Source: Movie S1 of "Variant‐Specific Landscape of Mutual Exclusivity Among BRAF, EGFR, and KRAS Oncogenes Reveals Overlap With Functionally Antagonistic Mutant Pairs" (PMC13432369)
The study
The authors examine how often particular BRAF, KRAS and EGFR mutations occur together in tumours and cell lines, then switch on a second oncogene in cultured cancer cells that already carry one and follow the cells.

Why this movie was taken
It is the untreated partner of a movie with doxycycline. PC-9 human lung adenocarcinoma cells, which naturally carry an EGFR exon 19 deletion (E746_A750del), were stably transduced with a doxycycline-inducible lentiviral construct encoding BRAF V600E linked to GFP through P2A. They are a puromycin-selected polyclonal pool. No doxycycline is given here. Grey is phase contrast; green is the GFP channel, meant to report transgene expression; the authors note that such inducible systems can be leaky. Single panel, IncuCyte S3 live imaging, one image every 12 h; the printed clock runs from 0 to 6 days. Whether day 0 is plating or the start of treatment in the paired wells is not stated. Field 0.82 x 0.82 mm; scale bar 400 µm.

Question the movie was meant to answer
Without doxycycline, how do cell number, cell shape and green signal behave over six days?

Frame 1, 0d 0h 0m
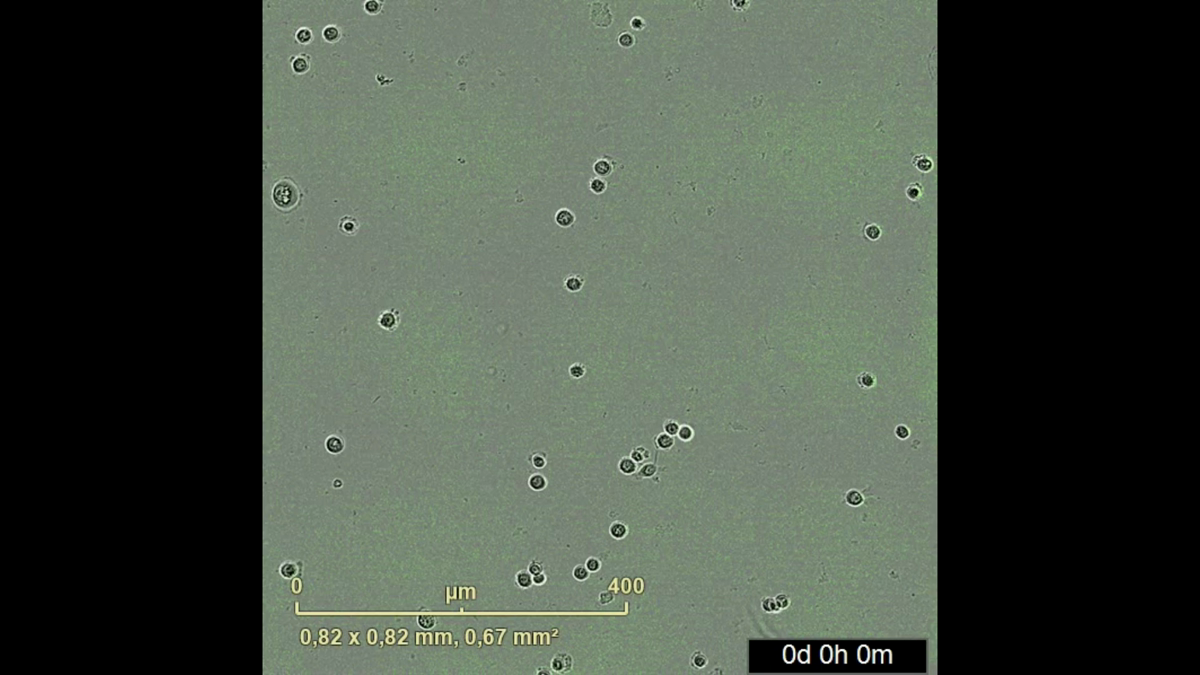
PC-9 cells grow because their exon 19-deleted EGFR signals without needing ligand, driving survival and division through RAS-RAF-MEK-ERK and PI3K-AKT. The added construct carries BRAF V600E, a kinase that activates MEK without RAS input. Doxycycline normally lets the transactivator engage the promoter. One transcript then yields both BRAF and GFP, separated at P2A, so GFP reports that the transgene is being translated but does not measure ERK activity. In other work, two strong drivers of this pathway in one cell often push ERK signalling beyond what the cell tolerates. This untreated well gives the baseline: growth on EGFR alone, plus any leak, which may vary between cells because the pool is polyclonal.

The population now is sparse, about 40 cells, and hardly attached. Nearly all cells are round and phase-bright at their edges, singly or in twos to fours, with almost no spread lamellae. Several carry small surface blebs or ruffles. This fits cells recently plated and beginning to adhere, though the start point is not stated and some blebbed, shrunken cells may be dying. One cell is nearly twice the usual diameter, possibly polyploid. No cell stands out in the GFP channel above the diffuse, grainy background, so any leak is below detection here.

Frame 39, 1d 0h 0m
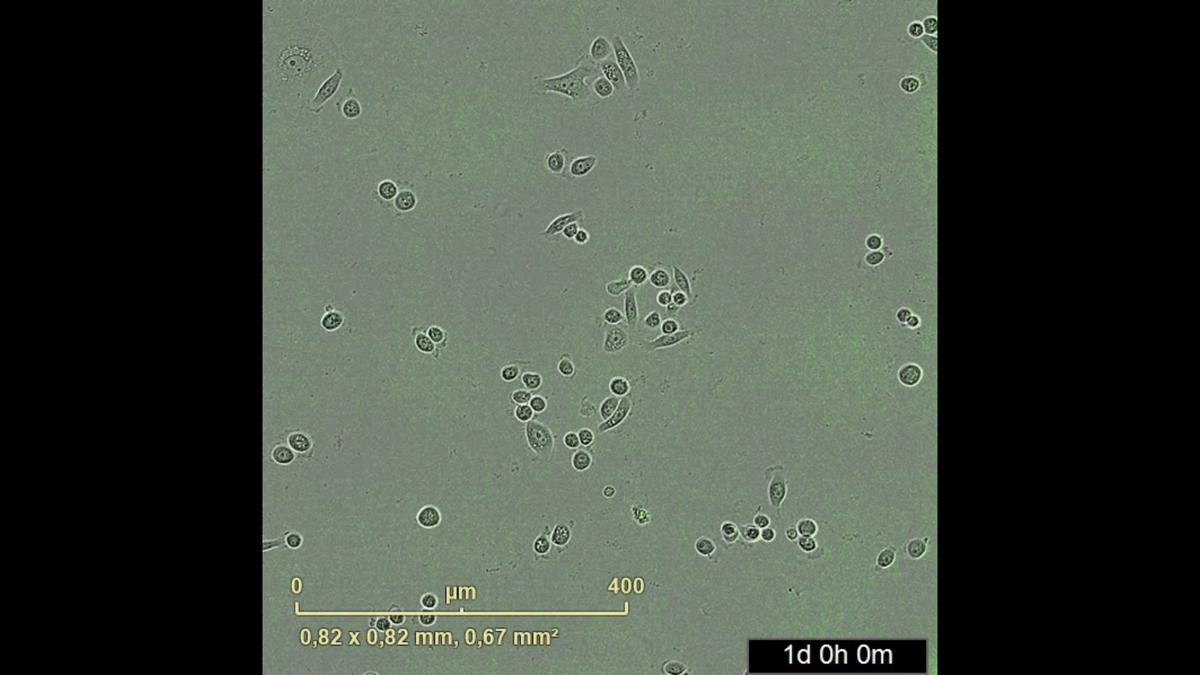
The PC-9 cells have attached and begun dividing, as expected if mutant EGFR alone can drive growth here. By 12 h several had spread into spindles or flattened ovals, presumably as integrin adhesions formed and actin pushed out lamellae. Many are still round and refractile at 24 h, so attachment is incomplete, with some perhaps in mitosis.

About 40 cells have become roughly 75. The field moved by about 150 µm between 12 and 24 h, so this count is approximate, but two isolated cells are each replaced by a close pair at the matching site, probably sister cells. Loose clusters have grown too, by division or by cells crawling together.

The oversized cell has flattened into a broad sheet around a granular centre without dividing, which supports polyploidy and suggests slowed cycling.

No intact cell rises above background in the GFP channel. One ragged fragment does, more likely autofluorescence from a dead cell than promoter leak. Early rounding was therefore mostly incomplete adhesion, not death.

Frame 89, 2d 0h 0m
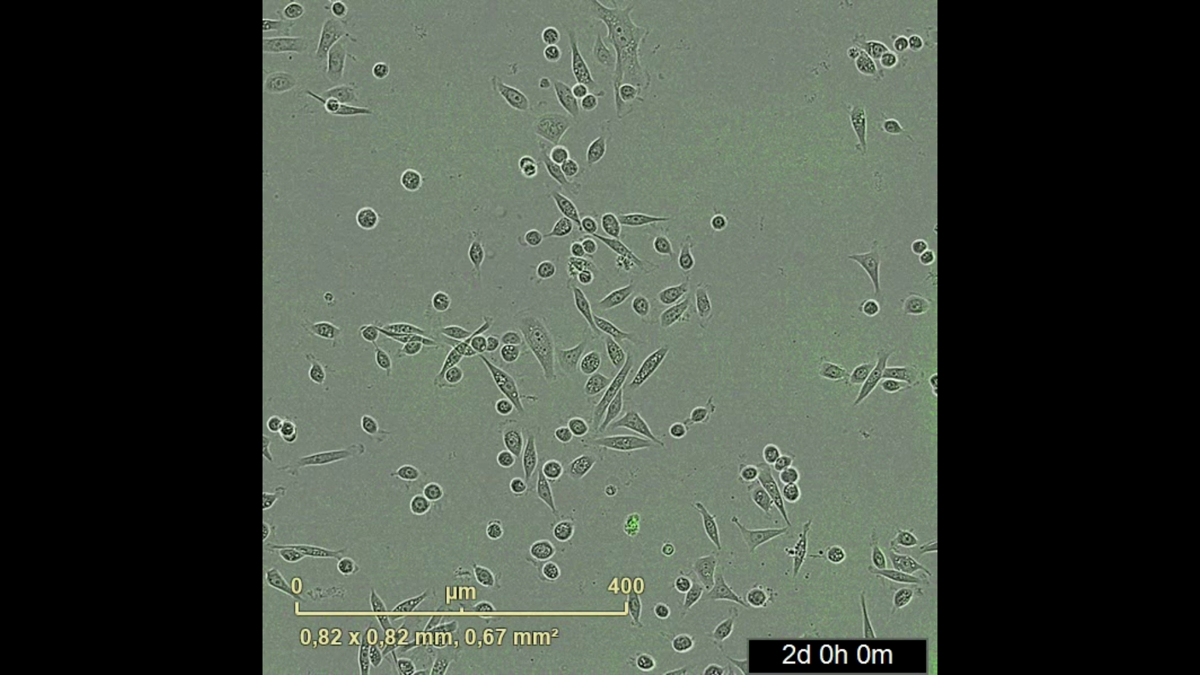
The PC-9 cells are proliferating on mutant EGFR signalling: roughly 75 cells have become about 150, with an intermediate count at 36 h. Division is probably the main source, although crawling across the field edge adds uncertainty. That fits a doubling time of about a day.

Around half the cells are now spindles or flat polygons with tapered ends, and the clusters have loosened and rearranged. This fits stronger adhesion and actin-driven migration. Many others stay refractile. One large pair seems to remain round throughout, far longer than mitosis normally lasts, so weak adhesion explains it better. The giant flat cell had reached the field edge by 36 h and is gone, probably having crawled out, so its fate is unknown.

The fragment with GFP-channel signal is brighter but stays put. Faint signal also appears in a small shrunken body and in granular, probably dying cells. Healthy-looking cells remain at background, so autofluorescence is likelier than promoter leak, though GFP retained from a leaky cell cannot be excluded.

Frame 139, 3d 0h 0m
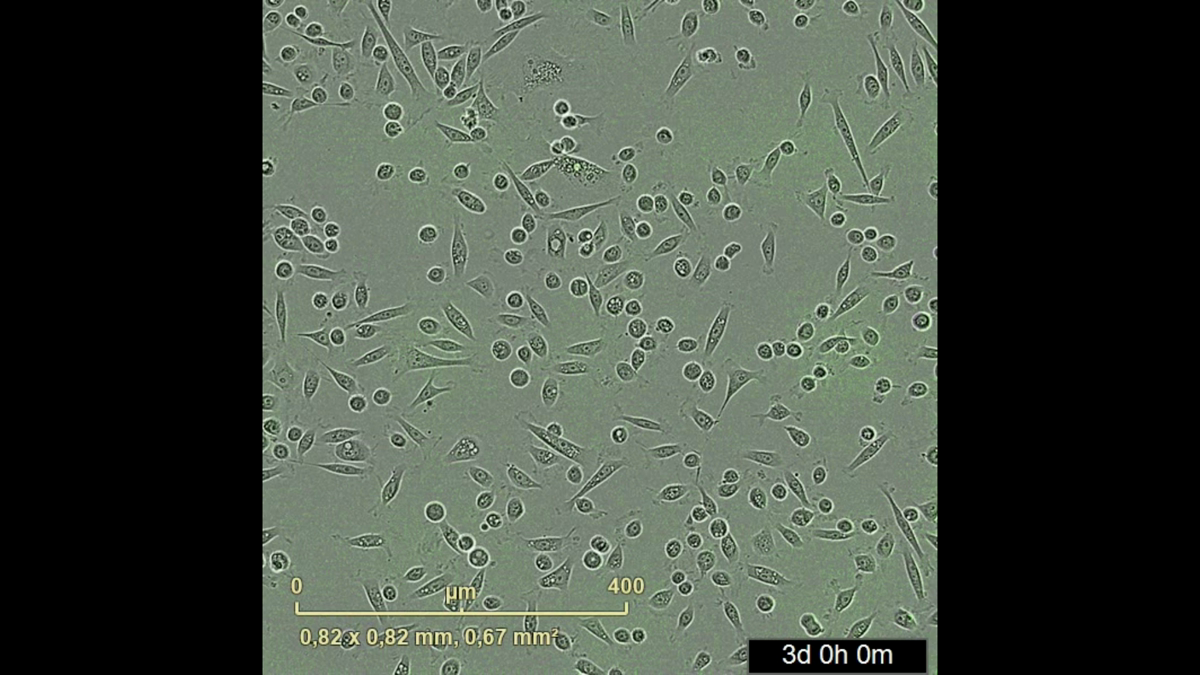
The PC-9 population keeps expanding on mutant EGFR alone, from about 150 cells to roughly 250 at 60 h and 300 now. The fluorescent fragment stayed put to 60 h, but it and the central cell cluster no longer match at 72 h, so the imaged area probably shifted or cells were displaced. The last growth step is therefore approximate.

Adhesion reversed partway. By 60 h most cells had spread into spindles or polygons and about a third were round; now nearly half are round and refractile. A few are dividing: one or two have a central bar like a metaphase plate, and one dumbbell-shaped cell is pinching in two. Yet a population doubling in about a day should have only a few percent in mitosis at once, so weakened adhesion is likelier. The doxycycline-treated partner well also rounds between 60 and 72 h, which points away from a change peculiar to this well and toward a shared disturbance, such as handling or a medium change. Widespread death is unlikely, since most round cells are smooth and intact.

Intact cells remain at background in the GFP channel. Signal appears in debris at 60 h and now only as puncta in one coarsely granular cell, suggesting autofluorescent vesicles, not promoter leak.

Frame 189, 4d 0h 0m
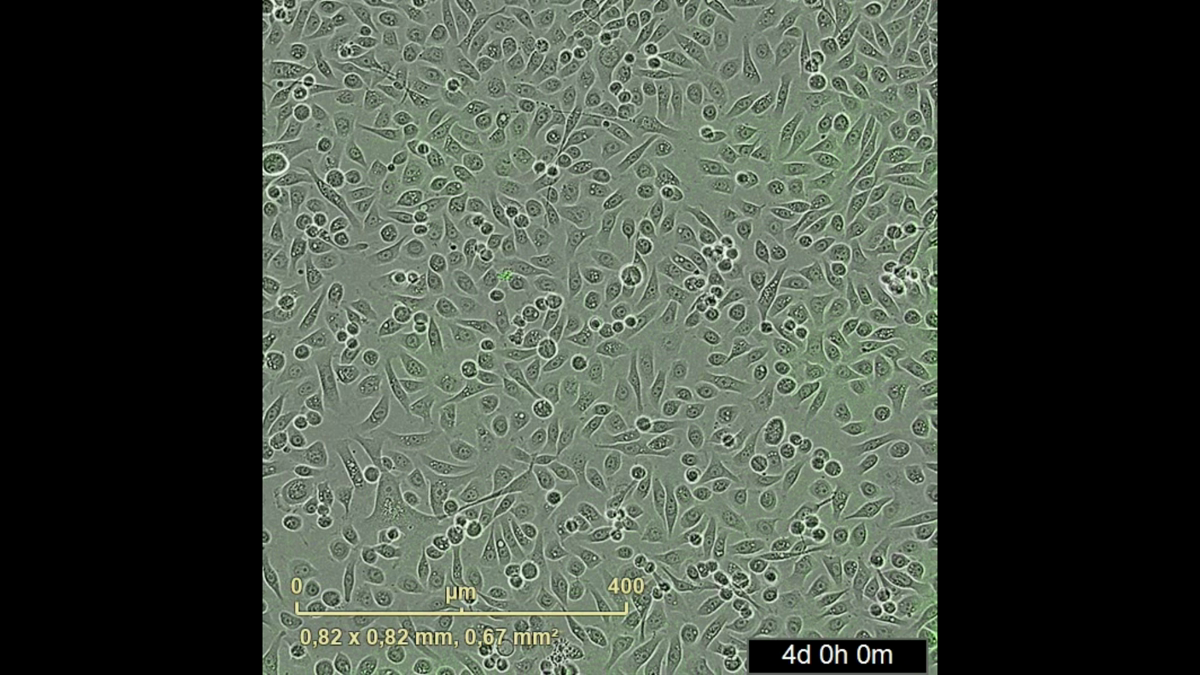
The PC-9 cells are still growing exponentially on mutant EGFR, from about 300 to roughly 450 to 500 at 84 h and 800 now. Individual cells cannot be followed across these 12 h steps and the imaged area may have moved, but the rise fits a doubling time of a day or somewhat less, with no sign of slowing.

Division is directly supported: at both 84 and 96 h, round cells contain a dark central bar, probably a metaphase plate.

Adhesion has recovered. By 84 h about two thirds of the cells were spread again, and now most form a mosaic of short spindles and polygons with narrowing gaps. The rounding at 72 h was therefore mostly temporary, not the start of death. Round cells remain as a minority, some in refractile clumps that may be loosely attached or dying. A giant flat cell with a granular centre suggests that rare polyploid cells persist.

In the GFP channel, two granular, probably dying bodies carried signal at 84 h, and now only a small ragged speck stands out, matching no intact cell. Promoter leak remains undetected despite the larger sample.

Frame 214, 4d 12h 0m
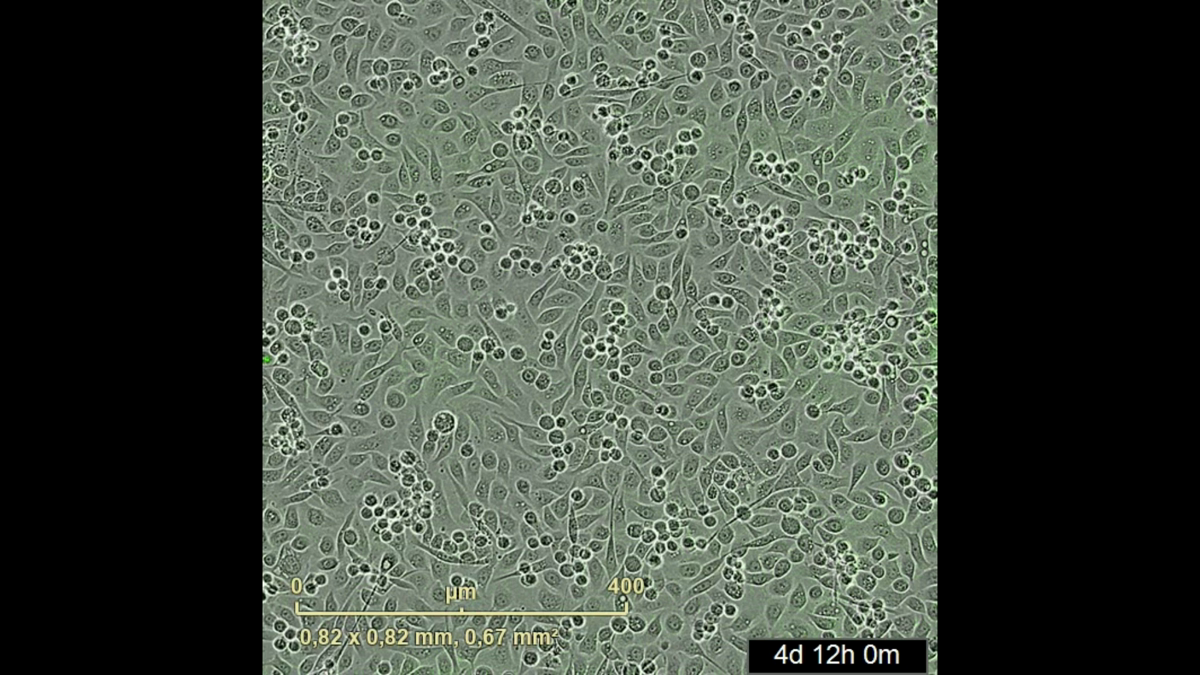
The PC-9 cells are filling the surface and beginning to pile up. From about 800 cells they have reached roughly 1,000 to 1,100, a smaller proportional rise than in the steps before, though overlap hides some cells and individuals cannot be matched across the step.

Division clearly continues: one round cell shows a metaphase-like bar, and another is elongated with two separated dark bands, as in anaphase.

Two states now sit side by side. Most cells form a flat, nearly continuous layer of polygons and spindles, with few open gaps. Many more than before are small, round and refractile, gathered in clumps of ten or more that seem to lie partly on that layer. Crowding probably leaves new daughters little surface to spread on, so they hold to neighbours instead. Loosely attached cells swept together is another possibility. Most look smooth, but the brightest clumps are too blurred to exclude dying cells, and there are too many for mitosis alone.

No intact cell clearly exceeds background in the GFP channel. One speck at the field edge cannot be assigned to a cell, so crowding has not revealed promoter leak.

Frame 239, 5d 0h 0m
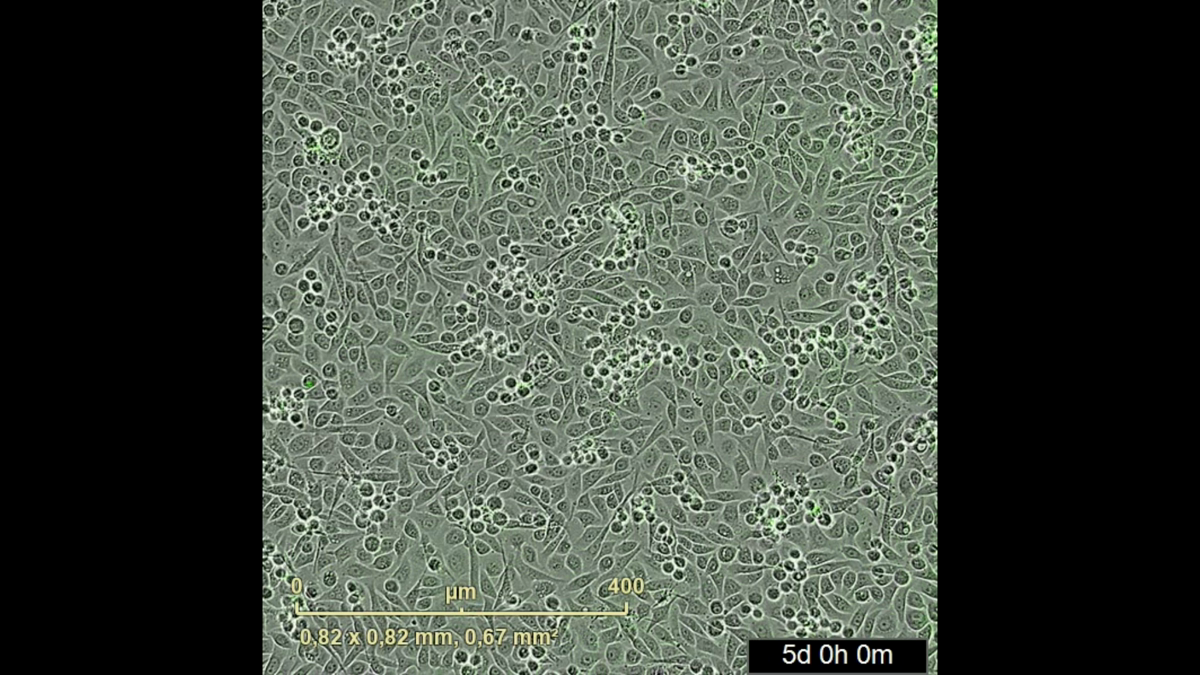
The PC-9 cells are still packing into the layer, with mutant EGFR apparently continuing to drive growth as space runs out. I estimate 1,200 to 1,500 cells, up from 1,000 to 1,100. The proportional rise looks smaller again, but stacking and unmatched positions make it uncertain how much of this is real slowing.

The flat cells now nearly tile the surface, many as smaller, closer-fitting polygons, with a few long spindles squeezed between or across them. The round cells still sit in clumps, some larger and more stacked than before. Their persistence fits crowding better than a brief rounding episode like that at 72 h. Many are smooth, but some clumps contain granular, fragmented material, so some death within them is likely. One flat cell holds a group of large vacuoles, probably a sign of individual stress.

In the GFP channel, several small foci have appeared. One lies to one side inside a round cell, and others sit between round cells or follow granular material in the clumps, including beside a very large round cell. Dead-cell autofluorescence and stacking probably explain this, although leak in a rare cell cannot be excluded. The spread cells remain at background.

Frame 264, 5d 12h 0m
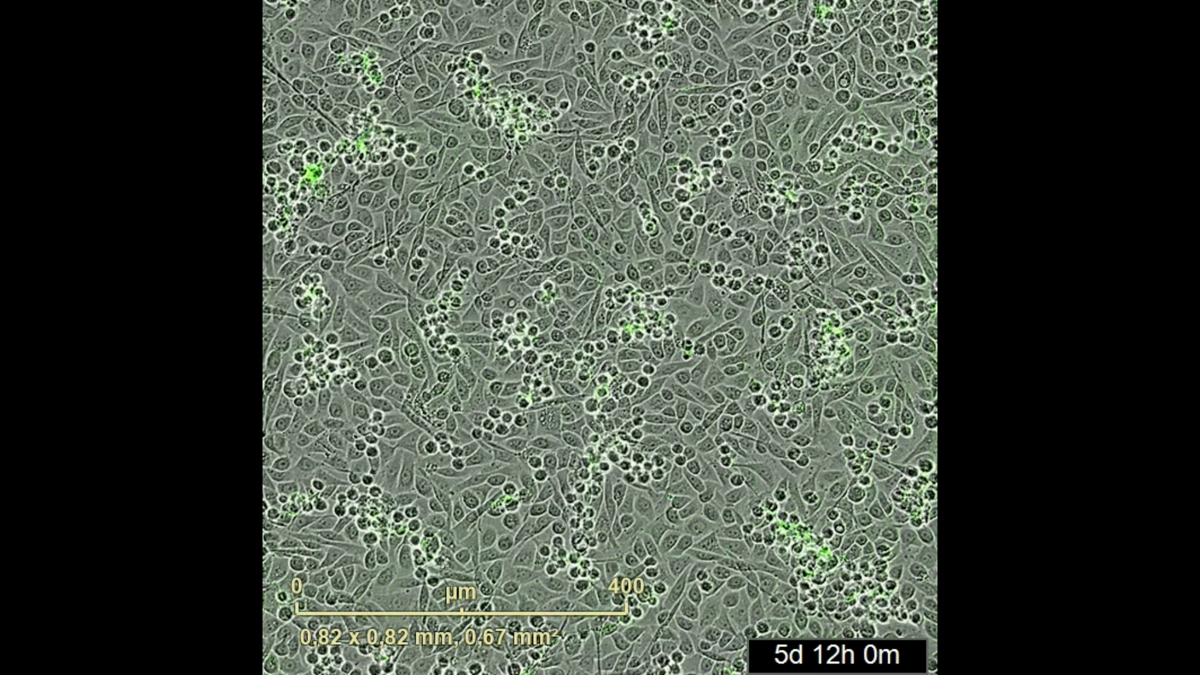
The PC-9 cells now gain little in number, and some of the clumps above the nearly complete layer are probably dying inside. I estimate 1,300 to 1,500 cells, only slightly more than at day 5. Stacking hides some, but at the earlier rate the field would have gained several hundred, so net growth has probably slowed through less division, more loss, or both. The flat polygons and spindles look much as before, so the layer itself appears healthy.

The new change is in the GFP channel: many clumps now contain clear signal, together covering about 1.5% of the field. It forms irregular patches over blurred, granular material, while many smooth round cells in the same clumps stay dark and the spread layer remains near background. Autofluorescence from dead cells trapped in the piles fits this best, with stacking adding to it. The treated partner well shows what induced expression looks like: from day 3, nearly all cells, spread and round, carry GFP through the cell body. Untreated LS513 cells, a different line and construct, also gain patchy signal over granular piles. Rare leaky cells that round up and collect here remain possible; a death marker or a parental PC-9 control would separate these.

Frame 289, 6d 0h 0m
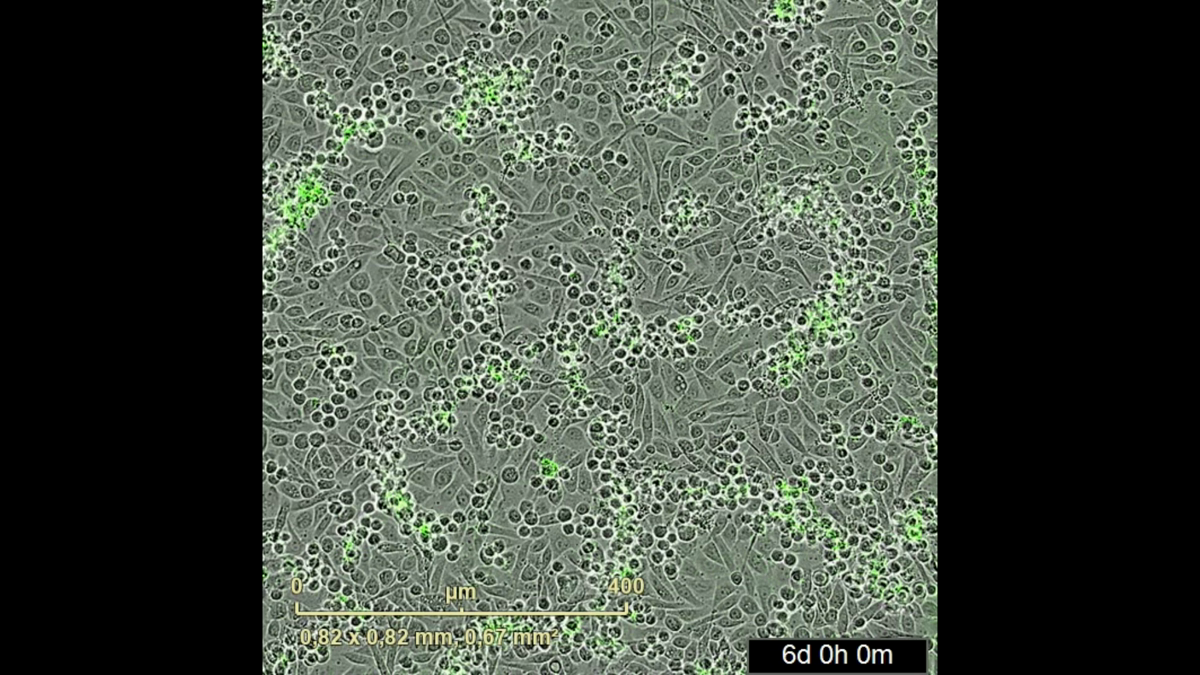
The PC-9 cells are now adding mainly to the piles, and slowly. The round cells have gathered further: their separate clumps have widened and joined into chains and piles across the field, while the flat layer beneath looks about as full as before. I estimate 1,400 to 1,700 cells. Even allowing for stacked cells that cannot be resolved, this is well short of another doubling since day 5, so net expansion has slowed. An elongated cell with two separated dark bands, probably in anaphase, shows that division has not stopped. Daughters without space to spread, plus cells squeezed out of the layer, probably feed the piles, though loose cells may also have drifted together.

The GFP-channel signal has spread with the piles, from about 1.5% to 4% of the field. A patch near the field edge, if it is the same clump, has roughly tripled in area and is now about 60 µm across. Signal still favours crowded, granular cores, while many smooth round cells are dark and spread cells stay near background, unlike the whole-cell GFP of the treated partner. Accumulating dead cells fit this best, but leak in a subset remains possible.

Over six days, then, about 40 untreated cells expanded roughly 35-fold, spread and became overcrowded, without population-wide reporter expression.

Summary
PC-9 cells grow on exon 19-deleted EGFR, which signals without ligand through RAS-RAF-MEK-ERK and PI3K-AKT. BRAF V600E-P2A-GFP should stay silent without doxycycline. At day 0 about 40 round cells were barely attached. Through day 2 (about 150 cells) many spread into spindles and polygons, presumably as integrin adhesions matured. The round share rose again from about a third at 60 h to nearly half at day 3, then fell back by 84 h. Growth continued to about 800 cells at day 4, a doubling time near 23 h, with metaphase-like cells supporting division. The flat layer nearly closed by day 5 (1,200 to 1,500 cells), and round cells gathered in clumps from 4.5 days, joining into chains and piles by day 6, at roughly 1,400 to 1,700 cells. Net growth therefore slowed as the surface filled, and crowding probably left daughters without surface to spread on. GFP-channel signal was confined to debris, granular bodies and small foci until day 5, then became widespread in the piles, while the spread cells stayed near background.

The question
Largely answered. Without doxycycline, cell number rose about 35-fold: near-exponentially to day 4, then clearly more slowly, although stacking hides some cells and the movie cannot say whether division fell or loss rose. Cells went from round to spread, then to a packed layer with piled round cells (days 5 and 6). The GFP channel shows no population-wide expression: through day 4, intact cells show no clear signal. From 5.5 days, signal is obvious in many piles, strongest in crowded, granular cores, reaching about 4% of the field. In the doxycycline-treated partner, by contrast, nearly all cells carry whole-cell GFP from day 3, whether spread or round, and about half as many cells are present at day 4. Dead-cell autofluorescence with stacking fits the untreated signal best, and untreated LS513 cells (another line and construct) show similar patches over granular piles, but leak in a subset cannot be excluded. The movie cannot show whether low BRAF V600E expression lies below GFP detection.

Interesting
1. Round cells pile into connected chains over a flat layer that looks healthy (days 5 and 6). They could be viable daughters growing without spreading, extruded cells, or dying cells. The piling is certain, its cause is not. Frequent imaging with nuclear and caspase-3/7 reporters would separate these, as would replating the loose cells.

2. The share of round cells rose at day 3 and fell by 84 h. The treated partner well rounded in the same interval, so a shared disturbance such as handling, medium change or cooling is likely. I am fairly sure of the reversal, but not of the exact cause, and the field may have shifted. Hourly imaging of undisturbed and deliberately handled wells would test this.

3. Very large flat cells recur. The first moved only about 50 µm between 24 and 36 h and then passed out of view, so the very large flat cell over 400 µm away at day 2 is almost certainly a different one; another is present at day 4. Such cells may be polyploid or senescent, with moderate confidence at best. DNA content, lamin staining, EdU and senescence markers would distinguish these from cell fusion or simple spreading.

